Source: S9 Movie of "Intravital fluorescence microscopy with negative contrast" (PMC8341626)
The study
The authors image bone marrow and lymph nodes in living, anaesthetised mice by two-photon microscopy. They use fluorescent tracers that do not enter cells, so the fluid around cells is bright and unlabelled cells can appear as dark objects. They test what this can show about cell positions, cell movement and blood flow.

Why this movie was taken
It is the fast time series used for the blood flow part of the study. It shows blood vessels in the skull (calvarial) bone marrow of a mouse, by the methods a wild-type C57BL/6, after intravenous injection of 70 kDa FITC-dextran. The dextran labels the blood plasma; blood cells are not labelled. Single panel, one fluorescence channel shown in grayscale, not inverted. One optical plane, 120 frames per second for 2 s (240 frames, about 8.3 ms apart). Field 327 x 85 µm, about 0.77 µm per pixel. No clock or scale bar is visible in the frames shown.

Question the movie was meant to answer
What movement can be seen inside the vessels at this frame rate, and can flow be followed in different vessel segments of one field?

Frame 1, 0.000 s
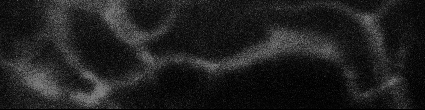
The calvarial marrow is drained by a network of thin-walled sinusoids, fed by narrower arterial vessels, which carry blood past the blood-forming cells and collect the new cells they release. FITC-dextran fills the plasma but is kept out of blood cells, so each red cell, about 6 µm across in mice, should displace tracer and pass as a moving shadow. At 8.3 ms per frame, a cell travelling at 1 mm/s would advance about 8 µm, roughly its own length, so the recording tests whether such shadows can be followed from one segment to the next.

At this moment the vessels are filled with labelled plasma and form a connected, irregular network. A central vessel widens from under 10 µm at its neck to about 20 µm, a calibre that suggests a sinusoid, and joins a branching cluster where segments meet around dark islands of tissue. The surrounding marrow and bone stay dark, so most tracer is still inside the vessels, although marrow sinusoids are known to leak dextran over time. Fainter segments probably lie partly out of the optical plane, or carry more cells and less plasma. No blood cell stands out clearly from the noise, and one frame cannot reveal flow or its direction.

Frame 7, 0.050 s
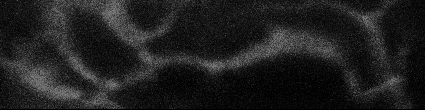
Blood is moving through the lower branching junction, carrying alternating stretches of tracer-rich plasma and cell-filled blood. At first, labelled plasma joins the oblique vessel to the broad lower vessel as a continuous hook. Over 50 ms the hook breaks up: one plasma stretch extends up the oblique vessel, away from the junction, while another draws back into the broad vessel and merges with the plasma there. A dark gap opens between them, probably one or more red cells displacing tracer. The plasma left at the junction shifts toward the limb leading to the central neck.

Both ends of the oblique stretch advance about 13–14 µm in small, consistent steps (near 0.27 mm/s). This suggests that blood divides here, though the feeding vessel is unclear. Vessel contraction is unlikely on this timescale, and a focus shift should alter the neighbouring vessels too. In the neck a plasma patch creeps a few micrometres toward the wide central vessel, too little yet to settle its direction. The wide vessel itself keeps its outline without a trackable single-cell shadow.

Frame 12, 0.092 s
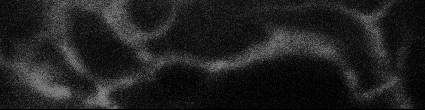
A fresh stretch of plasma enters the junction from the vessel at the lower edge, which identifies that vessel as the likely feeder left unclear earlier. It appears about 17 ms into the interval, then fills the mouth of the junction by 0.092 s, advancing at roughly 0.5 mm/s. Ahead of it, the older plasma keeps separating: the oblique vessel carries its stretch onward, with the trailing end moving about 12 µm (roughly 0.3 mm/s), while the plasma in the limb toward the central neck moves about 9 µm and fades as it spreads out.

The dark interval between old and new plasma is probably a short train of red cells dividing between the branches, since it is longer than one cell. Plasma in the broad lower vessel also draws farther from the junction, so that vessel may be a third outlet.

The neck's plasma patch shifts on toward the wide central vessel, with the earlier step totalling about 7–8 µm since the start (near 0.1 mm/s), so the limb probably drains that way. The wide vessel shows no single-cell shadow, perhaps because cells overlap across its greater width.

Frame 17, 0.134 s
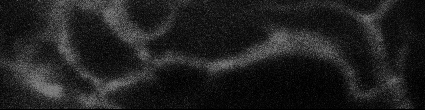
The junction now divides the new plasma between its outlets, showing repeated delivery from the lower feeder. One part enters the limb toward the central neck, its brightest region moving about 12 µm (roughly 0.3 mm/s). From about 0.109 s another extends as a narrow thread up the oblique vessel, behind the older stretch, whose trailing end moves on at a similar speed. The dark interval between them shortens to about one cell length, so probably only one or a few red cells remain there. The thread may be plasma squeezed between cells and the vessel wall.

The feeder mouth then dims, probably as more cell-rich blood arrives. Plasma in the broad lower vessel recedes another 7 µm or so, more slowly, and faint tracer spreads from the junction toward it, strengthening the case for a third outlet.

The narrow link beyond the wide central vessel has its own direction: dark gaps about the size of one or two red cells run along it toward the wide vessel and on into that vessel's tapering far end, at roughly 0.3 mm/s. The wide vessel is therefore being entered from both ends, by slow flow from the neck and faster flow from the link.

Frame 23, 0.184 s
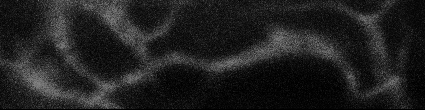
The lower feeder delivers another plasma stretch, so the junction is being fed cell-rich and plasma-rich blood alternately. The feeder brightens from about 0.16 s and the mouth by 0.176 s, roughly 80–90 ms after the previous filling. Two arrivals do not establish a regular rhythm; red cells probably just enter in uneven clusters.

Meanwhile, the plasma divided earlier keeps leaving. The trailing end of the older oblique stretch moves about 10 µm farther from the junction (near 0.2 mm/s), and plasma in the limb toward the central neck moves on at about 0.2–0.3 mm/s. Between 0.167 and 0.176 s the contents of all these vessels jump forward together, by roughly three times their usual step, so a couple of frames are probably missing there and speeds should not be read across it. That jump also makes the dark gap in the broad lower vessel close abruptly; on either side of it, plasma draws away from the junction, making a third outlet more convincing.

In the far narrow link, cell-sized gaps keep passing toward the wide central vessel, and the lumen then becomes continuous plasma as they clear.

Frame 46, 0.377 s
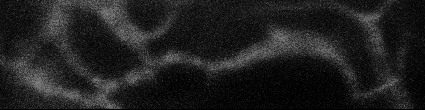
The lower feeder keeps delivering plasma and cell-rich blood in uneven turns. The plasma that had just entered its mouth reaches the junction by 0.218 s, when a fainter filling follows, and has run into the oblique vessel by 0.251 s. The junction end of that vessel then dims, probably as red cells follow. Another stretch fills the mouth near 0.310 s and the junction by 0.343 s, and enters the oblique vessel by 0.377 s, moving about 8 µm in the last 33 ms (roughly 0.2–0.3 mm/s). The feeder's last waits were about 60 and 100 ms, which favours random cell clustering over a fixed rhythm.

The limb toward the central neck changes from nearly continuous plasma to patches separated by short dark gaps, probably single red cells or small groups. The patches slow where limb and neck meet, then creep through the neck toward the wide central vessel at about 0.1 mm/s.

The far narrow link carries cell-sized gaps into the other end of that vessel at about 0.3 mm/s. Beyond it, the vessel below the Y-shaped branch is faster still: a plasma stretch climbs it to the branch by about 0.23 s, at roughly 0.9 mm/s.

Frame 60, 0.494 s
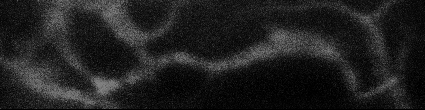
The lower feeder delivers its brightest plasma stretch so far, and the junction splits it almost as soon as it arrives. The mouth fills by 0.435 s and the junction is packed with tracer by 0.477 s. By 0.494 s the mouth has dimmed again, and the plasma has separated into a compact wedge at the base of the oblique vessel and central limb and a second stretch in the near end of the broad lower vessel. This direct delivery is the best evidence yet that the broad vessel is a third outlet. The dark gap between the two parts is probably red cells following from the feeder. The wedge's brightness suggests nearly cell-free plasma filling the lumen.

In the oblique vessel, the earlier stretch travels only about 15 µm by 0.452 s (near 0.2 mm/s), and the new wedge hardly advances into it at first, so the speed of this branch varies. This filling peaks roughly 130 ms after the last clear one, against about 60 and 100 ms before, so the deliveries remain uneven.

The neck's plasma patch moves on at about 0.1 mm/s toward the wide central vessel, while cell-sized gaps keep entering that vessel's far end from the narrow link.

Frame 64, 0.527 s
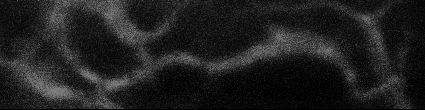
The junction divides the nearly cell-free plasma it just received between the oblique vessel and the limb toward the central neck. The wedge first stretches into a continuous arch spanning both outlets, then thins at the branch point by 0.527 s, leaving a separate bright stretch in each. The narrow dim gap is about one cell length, so it probably marks one or a few red cells arriving at the divide. The oblique front advances about 11 µm in 33 ms (near 0.3 mm/s), while the limb's front moves about 7 µm (near 0.2 mm/s), so the two outlets do not run at quite the same speed.

In the broad lower vessel, the plasma's trailing end draws away by about 9 µm from 0.502 s, also near 0.3 mm/s. This strengthens the third-outlet reading and shows that its flow is not consistently slower, as earlier intervals suggested. Fainter tracer now occupies the feeder mouth, probably blood with more cells than the last bright stretch. The neck's patch advances too little in this short step to add anything, and the body of the wide central vessel shows no single-cell shadow.

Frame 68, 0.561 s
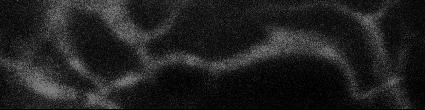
The lower feeder starts delivering another plasma stretch while the three outlets carry the last one away. The plasma in the oblique vessel moves about 10 µm in 33 ms (near 0.3 mm/s), that in the limb toward the central neck about 8 µm, and the trailing end in the broad lower vessel about 8–10 µm. The oblique and limb stretches stay compact, as expected of plasma held between red cells. Dimmer tracer remains across the junction, probably plasma around the cells that followed.

The feeder mouth brightens from about 0.544 s and its tracer reaches the junction by 0.561 s. Successive fillings have now been about 60 to 130 ms apart, the latest near 85 ms. That spread overlaps the heartbeat range of an anaesthetised mouse, but the waits are uneven and plasma speed shows no clear pulse, so uneven cell entry at an upstream branch remains the simpler reading. The bright patch in the neck continues toward the wide central vessel, by about 3 µm in this short step, in line with its earlier creep.

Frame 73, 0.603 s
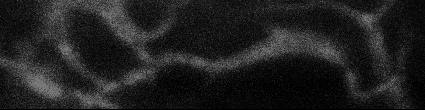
The junction divides the newly arrived plasma among all three outlets, while red cells probably fill the gaps between this delivery and the last. The compact plasma in the oblique vessel moves another 14 µm or so in 42 ms (about 0.33 mm/s), leaving a fainter tail reaching back toward the junction. That tail is probably plasma around trailing red cells rather than a cell-free stretch.

At the base of the limb toward the central neck, new plasma gathers and shifts about 7 µm outward. The stretch ahead of it moves 8 µm or so and becomes longer and dimmer, as if cells were mixing into it.

Tracer from the feeder mouth also extends toward the broad lower vessel, behind the previous plasma, whose trailing end draws away. The dark gap between them is about one cell length, repeating the earlier delivery to this third outlet. The lack of a clear speed change during this filling still gives no sign of a heartbeat pulse. Plasma in the neck creeps on toward the wide central vessel at a little over 0.1 mm/s, and cell-sized gaps still enter that vessel's far end from the narrow link.

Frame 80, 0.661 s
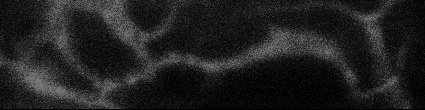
The junction's outlets now carry a more evenly mixed stream, with the compact plasma stretches losing their separation. In the broad lower vessel, the older plasma's trailing end draws back about 6 µm by 0.619 s (roughly 0.4 mm/s), then tracer from the junction closes the gap behind it, and from 0.636 s a continuous band joins the two. The red cells presumed to fill that gap probably spread out on entering the wider lumen, where they no longer block the full width.

The oblique vessel's bright plasma slows as it reaches the wider vessel of the branching cluster, from over 0.3 mm/s to about 0.2 mm/s, and dims there. Slowing is what a widening lumen should produce if the same volume must pass. Fainter, longer tracer follows it, probably plasma around a looser train of cells. The contrast between patches in the limb toward the central neck also falls, though they do not vanish.

The feeder mouth shows no clear dark interval or sharp new filling. The far narrow link keeps changing brightness because cell-sized gaps run along it toward the wide central vessel, which the neck continues to feed slowly from its other end.

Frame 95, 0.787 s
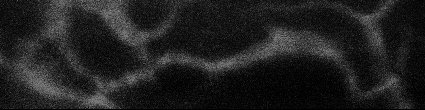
The lower feeder resumes separated deliveries after the more evenly mixed stream, and the limb toward the central neck carries them away one after another. A plasma patch already in this limb moves about 7 µm by 0.686 s (near 0.3 mm/s). A second leaves the junction more slowly at first, then reaches a similar speed. New tracer enters behind it at about 0.703 s, and the two nearly merge by 0.745 s. Red cells between them probably spread out or no longer fill the lumen.

The base of the oblique vessel stays comparatively dim, then gains a short plasma stretch by 0.787 s. The feeder mouth refills at the same time, roughly 90–100 ms after the previous delivery passed through it, again within the uneven range seen so far.

The vessel linking the branching cluster to the central neck dims near their meeting point, probably as cell-rich blood enters it from the limb. Plasma already farther along this link has crept toward the cluster since the start, so part of the limb's flow turns there, at only about 0.02–0.05 mm/s. Plasma in the neck keeps moving toward the wide central vessel at about 0.1 mm/s.

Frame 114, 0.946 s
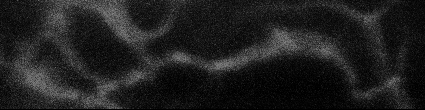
Plasma creeps steadily through the central neck toward the wide central vessel. A bright patch moves about 14 µm over the whole interval (near 0.09 mm/s), and a second ahead of it shifts the same way, with a dark gap, probably red cells, between them. Plasma in the limb supplying the neck travels about 10 µm in the last 50 ms (near 0.2 mm/s). The difference fits a split: some of the limb's flow turns into the link to the branching cluster, where a dim, probably cell-rich stretch moves toward the cluster at about 0.05 mm/s.

At the far Y-shaped branch, blood arrives from the vessel below. A long plasma stretch is halfway up that vessel at 0.854 s, packs the branch point by 0.887 s and passes into one upper arm by about 0.90 s, at roughly 0.9 mm/s. Dark, probably cell-rich blood then follows it up the vessel. This speed lies between published averages for calvarial sinusoids (about 0.2 mm/s) and arterioles (about 2 mm/s) [PMC7156750], so the vessel may be of an intermediate type. The wide central vessel shows slow drift from the neck side, but no single-cell shadow.

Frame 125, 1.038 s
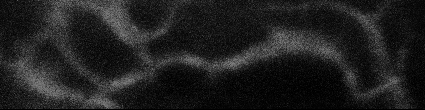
The lower feeder sends another plasma stretch through the junction, and this one goes mostly into the limb toward the central neck. It fills the branch point by 0.979 s, moves slowly at first, then leaves as a compact stretch, covering about 15 µm by 1.038 s (near 0.27 mm/s on average). Only a fainter thread goes up the oblique vessel, so this split looks unequal, perhaps because red cells entered that branch. A dim gap, probably cells, follows as the feeder mouth brightens again about 75 ms after its last filling. That shorter wait weakens the case for a steady pulse.

Plasma in the neck keeps moving toward the wide central vessel, by about 10 µm (roughly 0.1 mm/s). The dark gap ahead of it is carried along at the same pace and becomes only slightly shallower, as expected if red cells and plasma travel together.

At the far Y-shaped branch, a long dark stretch, probably a dense train of red cells, fills the branch point and one upper arm. Its rear end rises through the vessel below, with plasma following it toward the branch more slowly than the last stretch did. The wide central vessel still shows no single-cell shadow.

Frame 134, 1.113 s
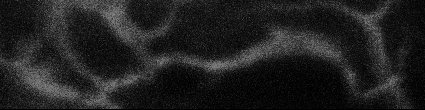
Plasma in the limb and central neck keeps creeping, then appears to leap forward. In the limb, the compact stretch advances about 9 µm by 1.088 s (near 0.2 mm/s), and the neck's bright patch about 5 µm toward the wide central vessel (near 0.1 mm/s). At 1.088–1.096 s and again at 1.105–1.113 s, plasma in several vessels shifts downstream within a single frame, the neck by about 4 and then 7 µm and the wide vessel by about 5 µm in the second step, and each resumes its former pace at once. A pressure surge should build and decay over several frames, so the recording probably skips some tens of milliseconds at each step; a very brief surge cannot be fully excluded.

Before this, the feeder's next stretch reaches the junction by 1.063 s and mostly enters the limb, while the oblique vessel stays dim, repeating the unequal split.

At the far Y-shaped branch, plasma rising from the vessel below replaces the dark train and brightens the branch point. A cell-sized dim gap passes from the narrow link into the far end of the wide central vessel, the usual direction there.

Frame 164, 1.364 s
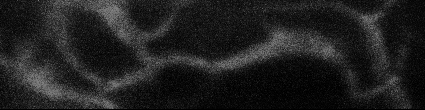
The neck keeps feeding the wide central vessel, slowly and steadily. Its bright plasma patch moves about 15 µm by 1.280 s (roughly 0.09 mm/s), then spreads out as it continues. The dark gap ahead, probably red cells, travels with it by about 25 µm over the interval and grows shallower, while tracer from the limb fills in behind.

The wide vessel carries this plasma on at about 0.05–0.07 mm/s, somewhat slower than the neck, as a wider lumen should. If both were round and the neck were the main supply, blood there should slow to about a quarter, so the wide vessel may be flattened. From its far end, cell-sized gaps arrive from the narrow link at about 0.3 mm/s and stop being visible where the two streams meet. The walls do not bulge there, so blood probably leaves through a branch outside the optical plane.

The feeder mouth fills at 1.238 s and the junction by 1.280 s. That plasma enters the limb at about 0.2 mm/s, leaving a dark, probably cell-filled gap behind, while the oblique vessel stays comparatively dim and runs at about 0.16 mm/s.

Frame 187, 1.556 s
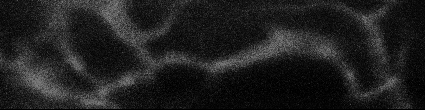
The oblique vessel regains a clear share of the feeder's plasma, so the unequal split favouring the limb was temporary. Faint older plasma in this vessel first creeps only about 18 µm from 1.364 to 1.490 s (roughly 0.15 mm/s). The feeder mouth and junction then fill by 1.456 s, and a bright, compact stretch occupies the oblique base by 1.490 s. It advances at about 0.3–0.4 mm/s up to 1.506 s, but at only about 0.2 mm/s from 1.515 s. Between those two frames plasma in the oblique vessel, limb and neck steps forward together, by 3–7 µm, so a few frames are probably missing and the step itself does not show a surge. The slowing after it is real in the frames on either side.

Red cells crowding the oblique entrance may have raised its resistance, then moved on. The gap behind the plasma is probably cells, and the mouth refills by 1.556 s.

The neck becomes patchy again near its meeting with the limb. Beyond the wide central vessel, the narrow link clears of a dense run of dark gaps, which moves into the wide vessel's far end, and plasma follows it.

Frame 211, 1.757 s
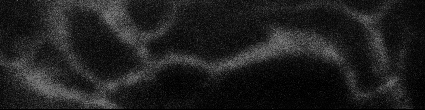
Blood keeps running up the oblique vessel, but at only about half its early average speed. The compact plasma stretch advances about 20 µm by 1.690 s (near 0.15 mm/s) and then dims as it merges into the wider vessel of the branching cluster. This vessel is therefore slow even though it is no longer short of plasma. The dark gap behind the stretch gives way to a faint, patchy thread that moves at a similar pace, probably plasma around a loose train of red cells.

The feeder's plasma reaches the junction by 1.590 s and enters the limb, which becomes nearly continuous for a time. By 1.757 s, plasma at the mouth forms an unbroken band with the broad lower vessel, while a dim gap, probably cells, separates it from the limb.

A plasma patch in the link between neck and cluster moves about 8 µm toward the cluster after 1.690 s, showing directly that some limb flow turns there. The rest goes on through the neck at about 0.09 mm/s. The wide central vessel shows no single-cell shadow in its body, though cell-sized gaps still enter its far end.

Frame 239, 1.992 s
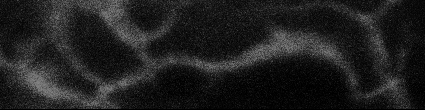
Plasma and cell-rich blood also take turns at the far Y-shaped branch, and both arrive from the vessel below. One plasma stretch rises through that vessel and packs the branch point by about 1.79 s, then leaves by an upper arm and the branch dims. A second is in the vessel below near 1.87 s and reaches the branch by about 1.90 s. A dim stretch, probably red cells, then climbs behind the last plasma and reaches the branch at the end. These movements again run near 0.9 mm/s.

In the neck, plasma fills the part nearer the wide central vessel that was partly dark, while the end near the limb dims as cell-rich blood enters it. Both move toward the wide vessel at about 0.08 mm/s; vessel widening is unlikely to explain the change this fast.

The lower feeder fills the junction near 1.874 s and again by 1.992 s, still unevenly shared: the oblique vessel receives only faint stretches. The recording thus resolves flow in most narrow segments through plasma gaps between cells, but no single-cell shadow in the body of the wide central vessel.

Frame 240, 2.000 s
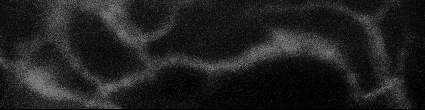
The network does not clearly change in this last 8.3 ms step. Plasma delivered to the lower junction remains there, with its brightest part perhaps 2–3 µm farther into the limb toward the central neck. That would fit flow near 0.3 mm/s, but a shift this small is close to the frame-to-frame noise. The oblique vessel stays comparatively dim, the neck shows no new break, and the far Y-shaped branch stays dim, probably filled by the cell-rich blood that had just climbed to it.

At the speeds measured in the slower narrow segments, blood moves less than half a red-cell length per frame, so its direction emerges only over several frames; in the vessel below the Y-shaped branch it moves about one cell length. Sampling is fast enough for both. In the wide central vessel blood moves well under 1 µm per frame from the neck side, so frame rate is not what hides its cells either; overlapping cells and weak contrast in its deeper lumen are likelier causes.

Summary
Blood enters the left part of this marrow network through a lower feeder vessel and divides at a junction among three outlets: an oblique vessel toward the branching cluster, a limb toward the central neck, and a broad lower vessel. FITC-dextran marks plasma, so bright stretches are cell-poor blood and the dark gaps between them are probably red cells.

Up to 0.60 s, feeder deliveries split repeatedly; plasma left by the oblique vessel at about 0.2–0.35 mm/s and by the limb at about 0.2–0.3 mm/s. Around 0.62–0.66 s the outlets carried a more evenly mixed stream. From about 0.98 to 1.11 s plasma favoured the limb. The oblique vessel regained a clear share near 1.46–1.52 s, but by then ran at about 0.15–0.2 mm/s. Throughout, the limb's flow divided again, into the neck (about 0.1 mm/s) and a link to the cluster (about 0.05 mm/s). The wide central vessel received blood from both ends, slowly from the neck and at about 0.3 mm/s from the far narrow link. The vessel below the Y-shaped branch carried blood toward the branch at about 0.9 mm/s. The vessels kept their layout and calibre, so the changes came from their contents.

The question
Largely yes. At 120 frames per second, plasma stretches and dark gaps can be followed, with direction and approximate speed, in most narrow segments of one field. The lower junction is clearest: one delivery divides between 0.477 and 0.527 s. Neck flow is readable from the first tenth of a second, flow in the narrow link runs toward the wide vessel all along, and a plasma stretch climbs to the Y-shaped branch and leaves by one arm at 0.85–0.90 s. The other upper arm stays unreadable. The wide central vessel shows slow bands of plasma but no single-cell shadow in its body. Individual red cells are inferred from gap length, not identified. All speeds are approximate in-plane values. Contents of several vessels jump in one frame near 0.17, 1.09, 1.11 and 1.51 s, so some frames are probably missing there and no surge should be read from those steps.

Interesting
1. The junction shares plasma unequally and changeably (about 1.0–1.1 s against 1.5 s). In other microvessel networks red cells divide unevenly at branches [PMC5114676], and simulations suggest that they tend to even out the outflow speeds [PMC6750893]. Red cells crowding one entrance may do the same here. The change in sharing is fairly certain; the cause is a guess. Labelled red cells, imaged with the plasma, would show cell number and speed in each branch.

2. The wide central vessel is filled from both ends, yet it neither swells nor shows an exit. Its streams meet at one place, so blood probably leaves there through a branch out of the optical plane. The converging directions are well supported; the exit is inferred. A volume image of this vessel would test it.

3. Where the limb ends, flow roughly balances. Taking calibres near 7 µm for the limb, 8 µm for the neck and 9 µm for the link, and round lumens, the two slower branches together carry about what the limb brings. This explains the slow neck without a blockage. The same sum does not close at the lower junction, where feeder speed and the broad vessel's shape are poorly known. Feeder fillings were mostly 50–130 ms apart without a steady period, so a cardiac link has little support; a longer recording with an ECG would settle it.

